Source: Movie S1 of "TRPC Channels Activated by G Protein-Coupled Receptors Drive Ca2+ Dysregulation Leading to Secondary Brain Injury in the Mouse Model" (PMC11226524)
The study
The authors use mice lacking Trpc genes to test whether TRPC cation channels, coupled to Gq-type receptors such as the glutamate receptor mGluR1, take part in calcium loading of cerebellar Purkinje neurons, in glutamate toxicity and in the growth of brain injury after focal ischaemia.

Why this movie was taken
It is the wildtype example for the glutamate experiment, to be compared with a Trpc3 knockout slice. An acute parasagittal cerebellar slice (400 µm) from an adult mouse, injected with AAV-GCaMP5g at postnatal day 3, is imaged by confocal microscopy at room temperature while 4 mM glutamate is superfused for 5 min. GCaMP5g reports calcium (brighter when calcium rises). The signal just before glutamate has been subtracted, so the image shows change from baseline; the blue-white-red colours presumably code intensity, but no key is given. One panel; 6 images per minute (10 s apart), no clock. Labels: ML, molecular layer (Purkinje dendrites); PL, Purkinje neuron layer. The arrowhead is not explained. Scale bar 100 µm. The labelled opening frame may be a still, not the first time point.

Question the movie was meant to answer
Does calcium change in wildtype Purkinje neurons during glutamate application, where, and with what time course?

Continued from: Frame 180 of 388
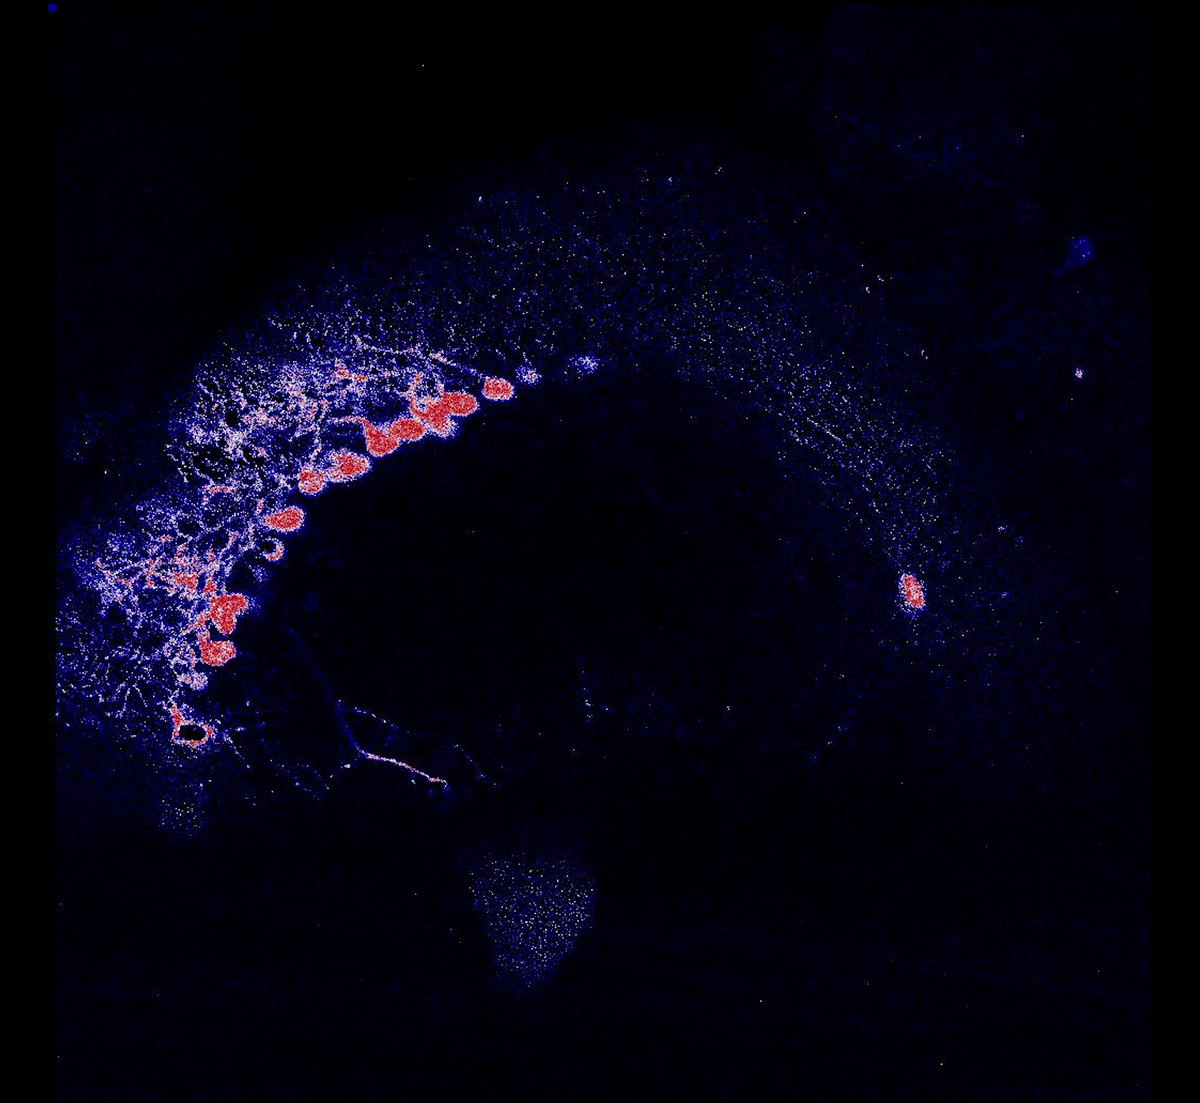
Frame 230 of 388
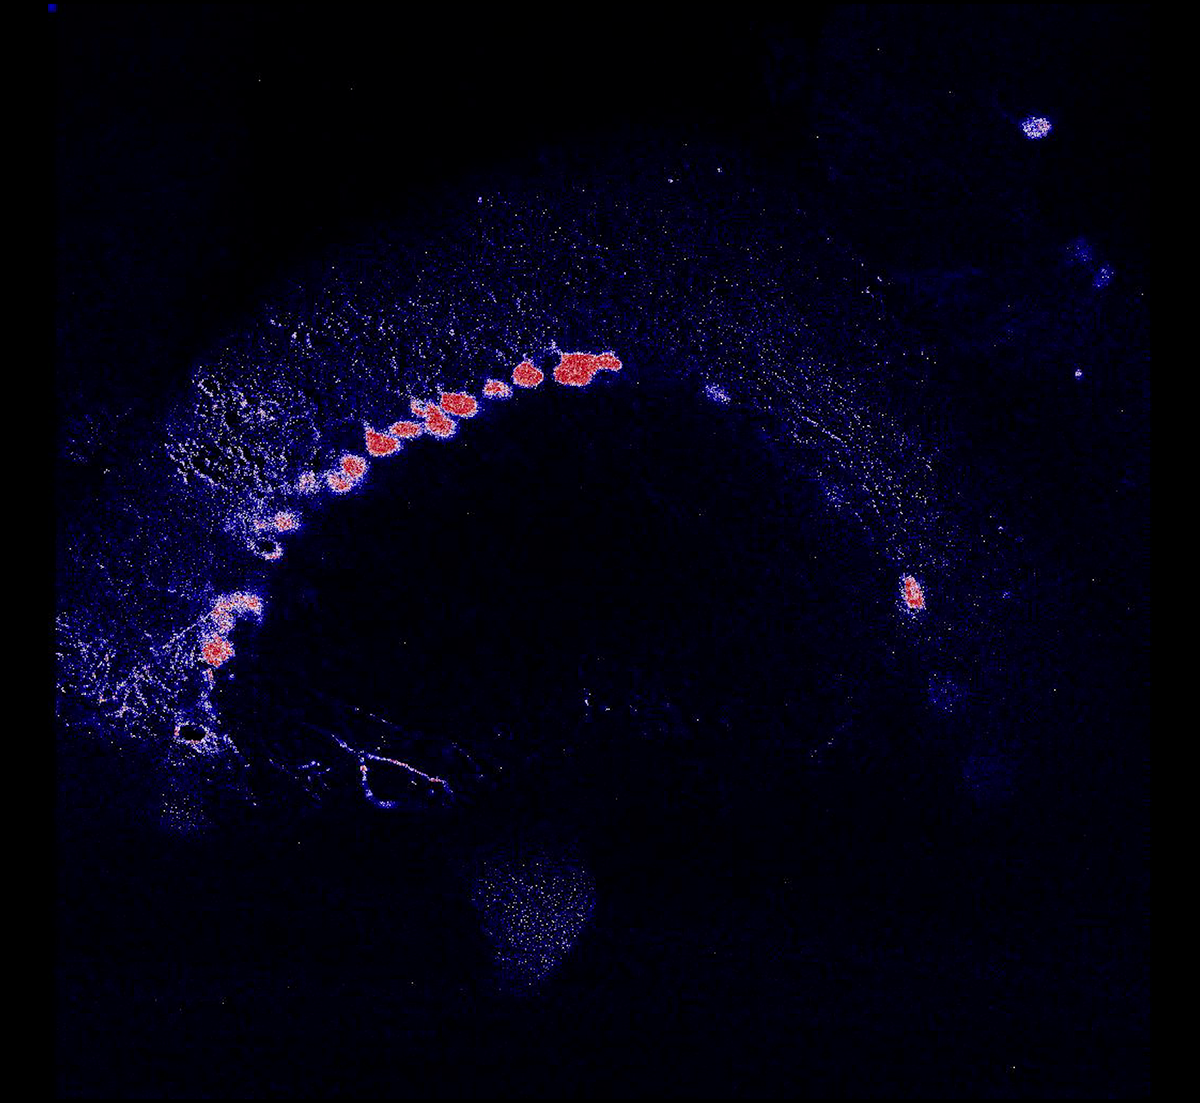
The Purkinje neurons now keep calcium high mainly in their somata, while dendritic loading collapses. GCaMP5g signal fades first in the trees at the early-responding end, then in the later ones; a thick proximal dendrite outlasts its fine branches. The early somata hold longer, then several dim. If this interval lasts about 50 s, glutamate is probably still present, so the fall would reflect channel or receptor inactivation and calcium removal rather than washout. Swelling or focus shift could contribute, and the coarse mottling left in the outer molecular layer may be displaced tissue.

Recruitment continues: three somata farther along the row become strong, then fainter ones appear on both sides of the isolated far-side soma. Beyond the lobule, a second probable soma joins the faint one already there, and a third, farther out, brightens late and most strongly. This sequence suggests a slowly advancing front of glutamate or depolarisation, but the isolated far-side soma responded ahead of it, so local access or excitability matters too. The deep process dims toward the Purkinje layer as a second branch brightens and extends outward, consistent with delayed calcium entry in an axon collateral.

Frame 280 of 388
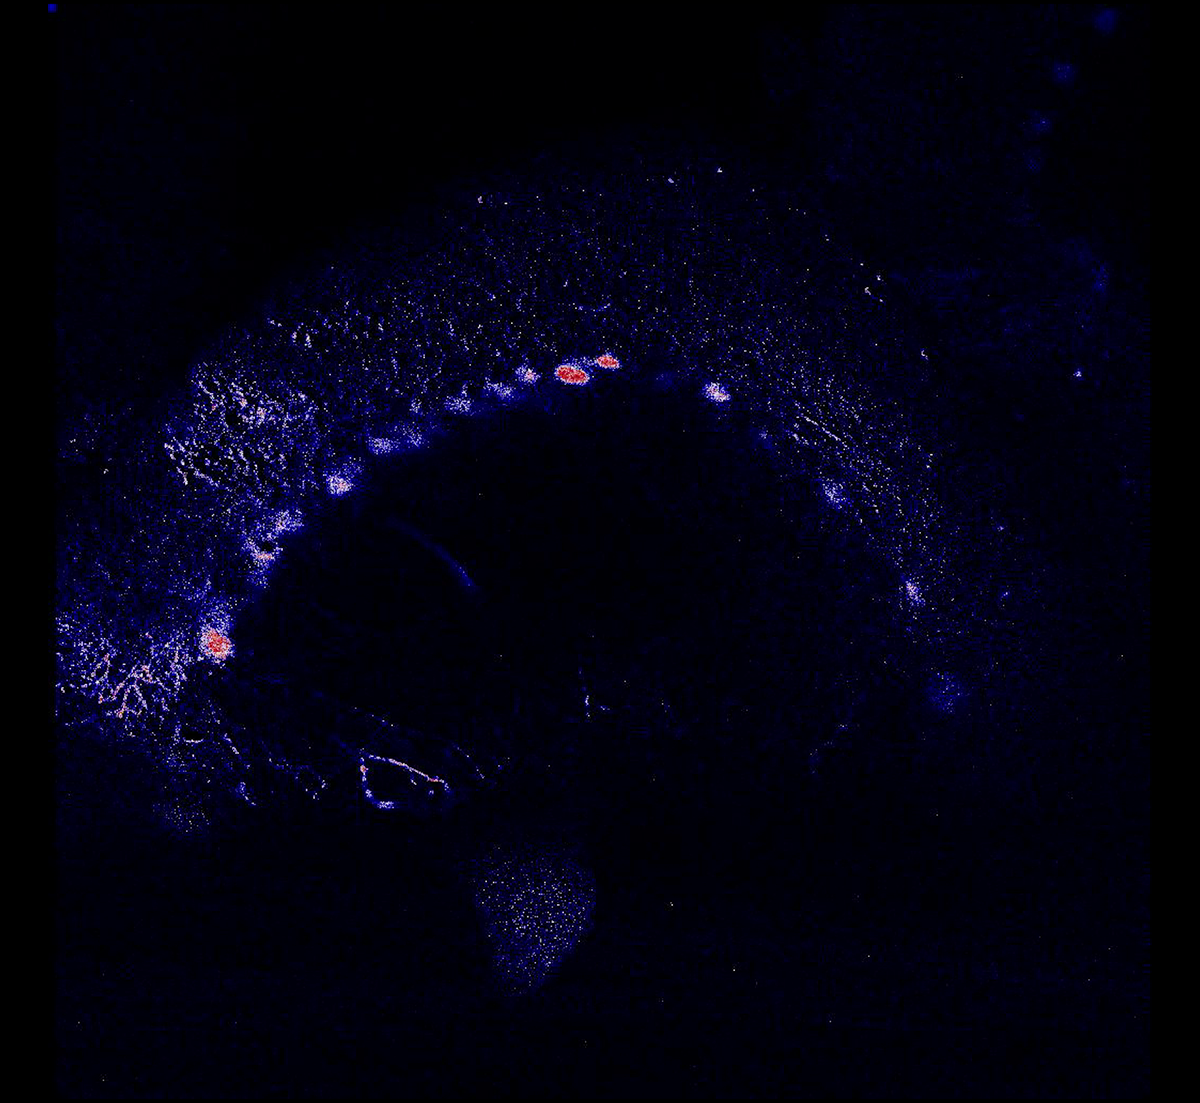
The Purkinje somata are now following their dendrites down: most of the row falls from strong to weak GCaMP5g signal. The fall follows when each cell loaded better than where it lies: cells recruited first tend to dim first, wherever they sit in the row, while the last two recruited stay strong. A soma at the early-responding end also stays strong, but it loaded about 40 s after its neighbour. Each cell thus seems to run its own transient of roughly the same length. At 10 s per image with repeated images, about 50 s has passed, so glutamate is probably still present. Channel inactivation, depolarisation block, mGluR1 desensitisation and calcium pumping could all contribute, but swelling or acidification, which dims GCaMP, could mimic recovery.

Beyond the lobule, the strong soma fades while faint spots, probably Purkinje somata, appear progressively farther along, at roughly 3 µm/s. Cortical spreading depression elsewhere travels at 2–5 mm/min, over ten times faster [PMC5993812], so slow entry of glutamate is a good alternative to a self-propagating wave. Two far-side somata strengthen as the isolated one weakens. A faint process, probably an axon, emerges deep to the fading row, and the older deep process persists, so axons may load or clear later. Fine branches beside the persistent soma remain or sharpen, so dendritic collapse was less uniform than I suggested, unless tissue shifted.

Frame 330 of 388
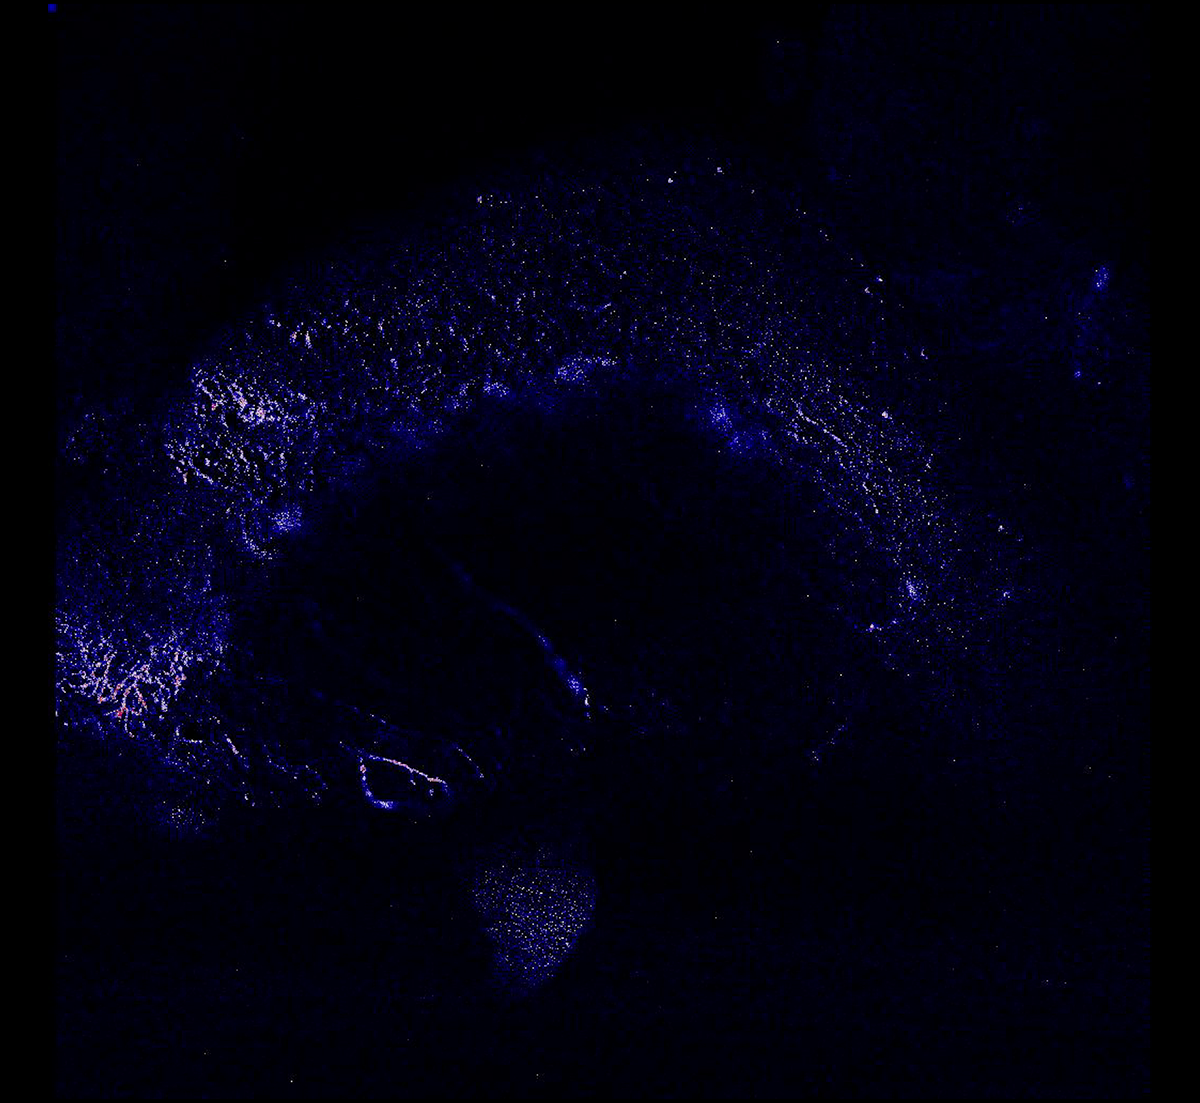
The Purkinje neurons have now cleared most of their somatic calcium signal in the main row, while an axon and a few far-side somata are still loading. The two strong late somata fade first, then the persistent soma at the early-responding end drops from near its plateau to a weak signal in about 20 s. Its plateau of about two minutes thus ended abruptly, as if calcium entry shut off while pumps kept working, although swelling or acidification could still exaggerate the fall.

Deep to the fading row, the faint process extends its GCaMP5g signal roughly 100 µm farther from the somata in about 20 s, to a brighter, bead-like end, while the part nearer the somata then dims. This is far too slow for action potential conduction and close to the micrometres-per-second pace of somatic recruitment, so a passing depolarisation or glutamate front may open axonal calcium channels locally.

On the far side, the soma nearest the row holds and then fades, as one or two diffuse neighbours rise faintly beside it. Beyond the lobule, the chain of spots fades, and one near its start, which had loaded early, brightens weakly again. Fine branches beside the silenced soma also brighten and the older looped process barely changes, so I would now suspect tissue displacement against the subtracted baseline as much as lasting calcium there.

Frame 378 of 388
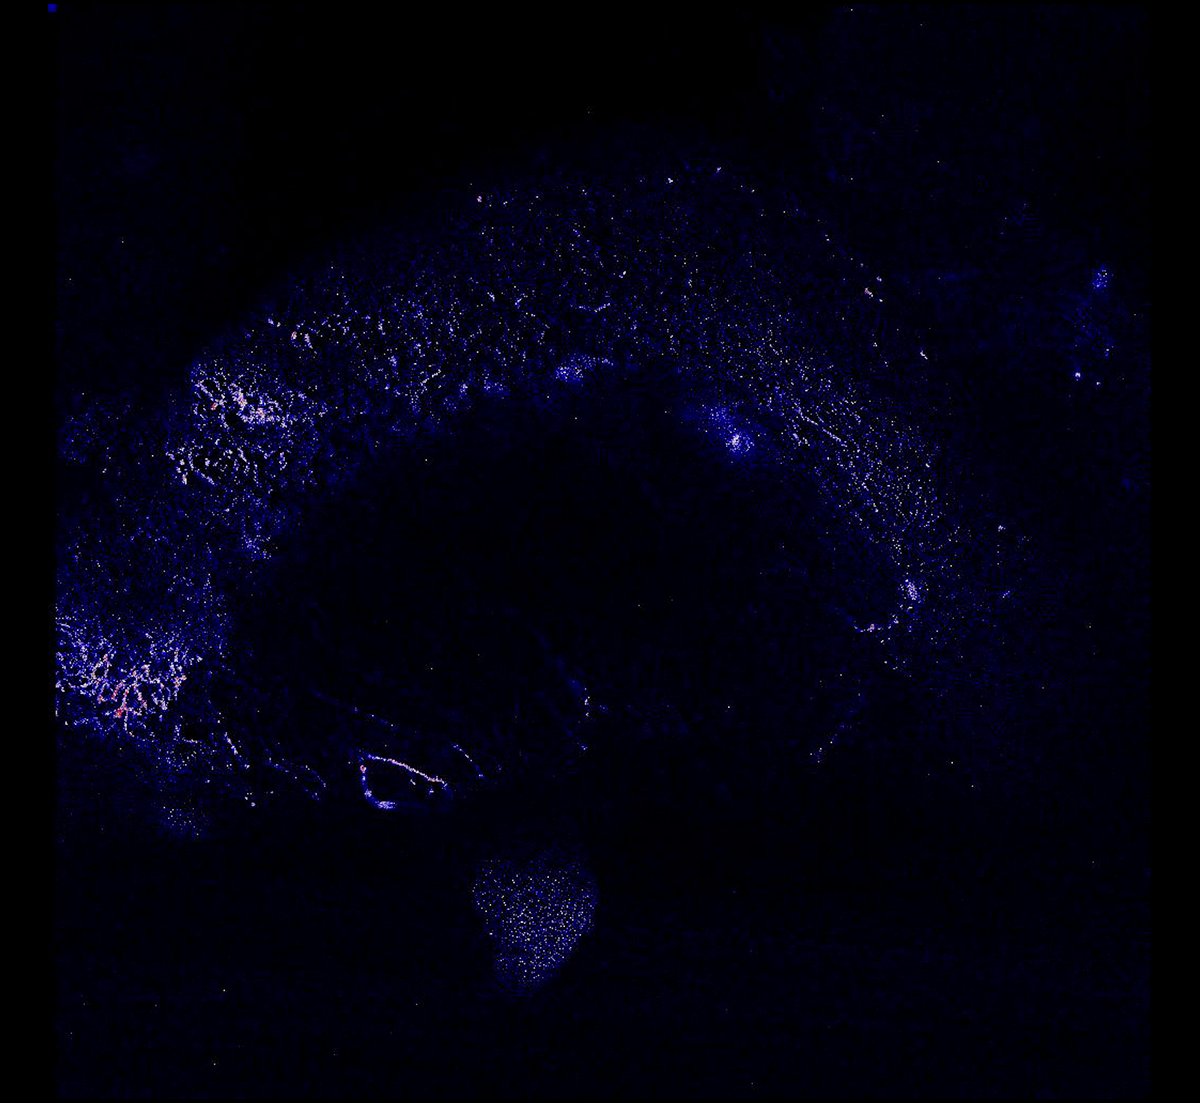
The Purkinje neurons have largely cleared the calcium detectable above baseline, but one far-side soma loads further. Its GCaMP5g signal was already faintly raised, pauses for about 30 s, then climbs over the last two images to its highest level, still less than half that of the strongest somata. A diffuse neighbour stays dim. This is probably a second rise rather than a first one, perhaps renewed entry or store release while glutamate is still present, though two overlapping out-of-focus cells could look the same. The residue of the last strong soma of the main row disappears, and the remaining row dims slowly or holds a weak signal.

The deep axon-like process fades over tens of seconds, dim first nearer the somata, leaving only specks at its far end. Local calcium removal after the front passed would explain this.

The fine branches and looped process hardly change. Such fixed, sharp patterns beside silent somata favour swelling or displacement against the subtracted baseline, though lasting dendritic calcium is possible.

At ten frames per image, the recording covers roughly 5 min, and a typical soma in the row stays above half its peak for under two minutes. Wildtype somatic loading thus looks transient, probably ending before glutamate washout, but dimmed fluorescence does not prove the cells recovered.

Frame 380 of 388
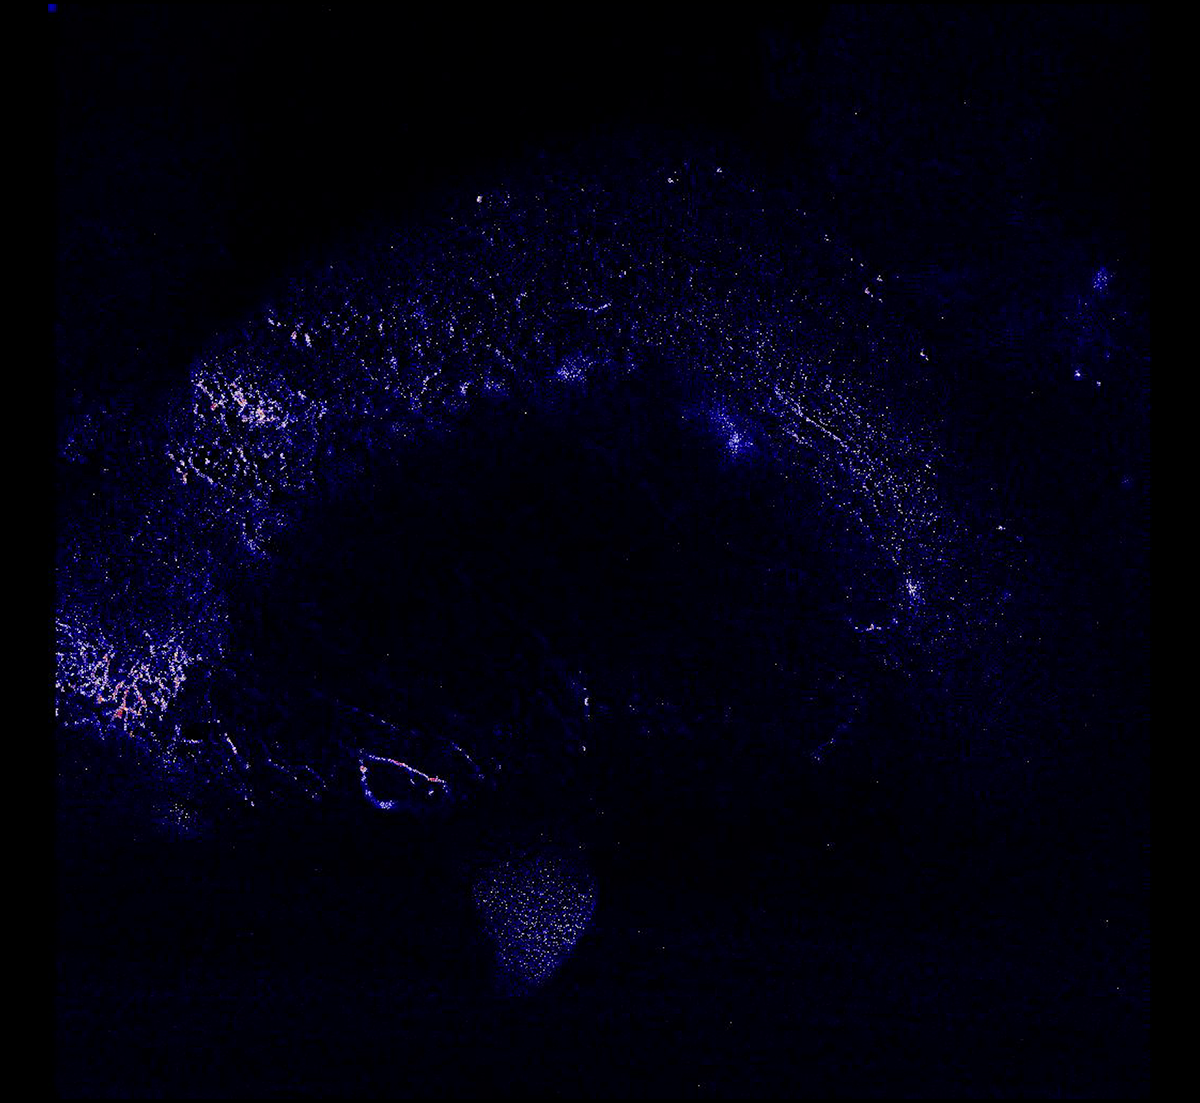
The Purkinje neurons have barely changed their calcium over this step, which is one new image, or about 10 s. The far-side soma that loaded late is the strongest soma left. It dims only slightly from the highest level it has reached, so its second rise has not subsided, and one step cannot show whether it is past its peak. The last cells of the row keep a weak GCaMP5g signal, and their small changes are no larger than the speckle's flicker between images. No soma, dendrite or axon starts a new rise.

The fine dendritic branches and looped process stay sharp while the random speckle around them changes, so they are real structure rather than noise. That persistence fits either tissue displaced against the subtracted baseline or calcium retained in thin processes, and does not separate the two.

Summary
Purkinje neurons take up calcium when glutamate depolarises them and activates mGluR1; from other work, mGluR1 both opens TRPC3 and releases stored calcium [PMC5381626], voltage-gated channels add to this, and pumps oppose it. The opening (frames 1 to 89) is a held still matching the response near frame 180. The recording proper starts at frame 90, with ten frames per 10 s image, so times below count from there.

Calcium is near baseline for about 30 s. By 50 s, dendrites at one end of the row and scattered somata load, and by 90 s most labelled somata there are strongly loaded, while the earliest tree is already fading. Dendritic signal largely collapses by 140 s as somata farther along join. By 190 s most early somata have dimmed, and by 240 s nearly all have. A far-side soma rises faintly near 220 s, climbs again to its highest level near 280 s and is still raised at the end. GCaMP5g thus reports staggered, mostly transient loading, leaving weak somatic signal and some sharp fine processes.

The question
Yes: calcium rises in wildtype Purkinje neurons, in dendrites, somata and probably axons. Frame 90 shows the quiet baseline, 140 to 180 recruitment, 230 dendritic decline with somata still loaded, and 280 to 380 somatic decline. A typical soma in the row stays above half its peak for about 1.8 min, and later cells extend the response across the slice.

The movie answers where calcium changes clearly, but the time course only partly. Its legend places it during the 5 min application, and its 30 images span 290 s, so the decline probably happens in glutamate; the moment glutamate reached the cells is unmarked, so latency is unknown. Swelling, focus shift or acidification could exaggerate the fall. One slice cannot show TRPC3's contribution. In the companion knockout movie somata also load, several staying raised to the end, and dendrites fill in only a few places, but that is a different slice with its own labelling. In the companion movie of an mGluR1 agonist, apparently on this same slice, many of the same somata load transiently with far less dendritic filling, so mGluR1 alone did not reproduce the glutamate response there, if the display scales match.

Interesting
1. Somata are recruited roughly along the row and beyond the lobule, at about 3 µm/s in the later stretches, with clear exceptions: two early-end or mid-row cells load late, and one far-side soma loads early. Dimming follows each cell's own onset rather than its position. The pace is over ten times slower than cortical spreading depression (2–5 mm/min) [PMC5993812], so advancing glutamate is at least as likely as a self-propagating wave. The speed is fairly certain, its cause is not. Reversing superfusion direction while recording extracellular potassium and DC potential would separate these.

2. Dendrites lose signal before their somata, and one soma at the early end, which loaded late, holds a plateau of about two minutes, then drops within about 20 s. Thin branches may clear calcium faster, or entry may shut off at depolarisation block. I am moderately confident of the order, less of the mechanism. Patch recording with a calcium-insensitive volume and focus marker, plus a pH indicator, would test this.

3. An axon-like process carries a signal outward at about 4 µm/s, too slow for action potentials and close to the pace of somatic recruitment, suggesting local loading within the front. Its identity is probable only. Axonal labelling, with tetrodotoxin and then calcium-channel blockers, would test whether spikes or local channels load it.

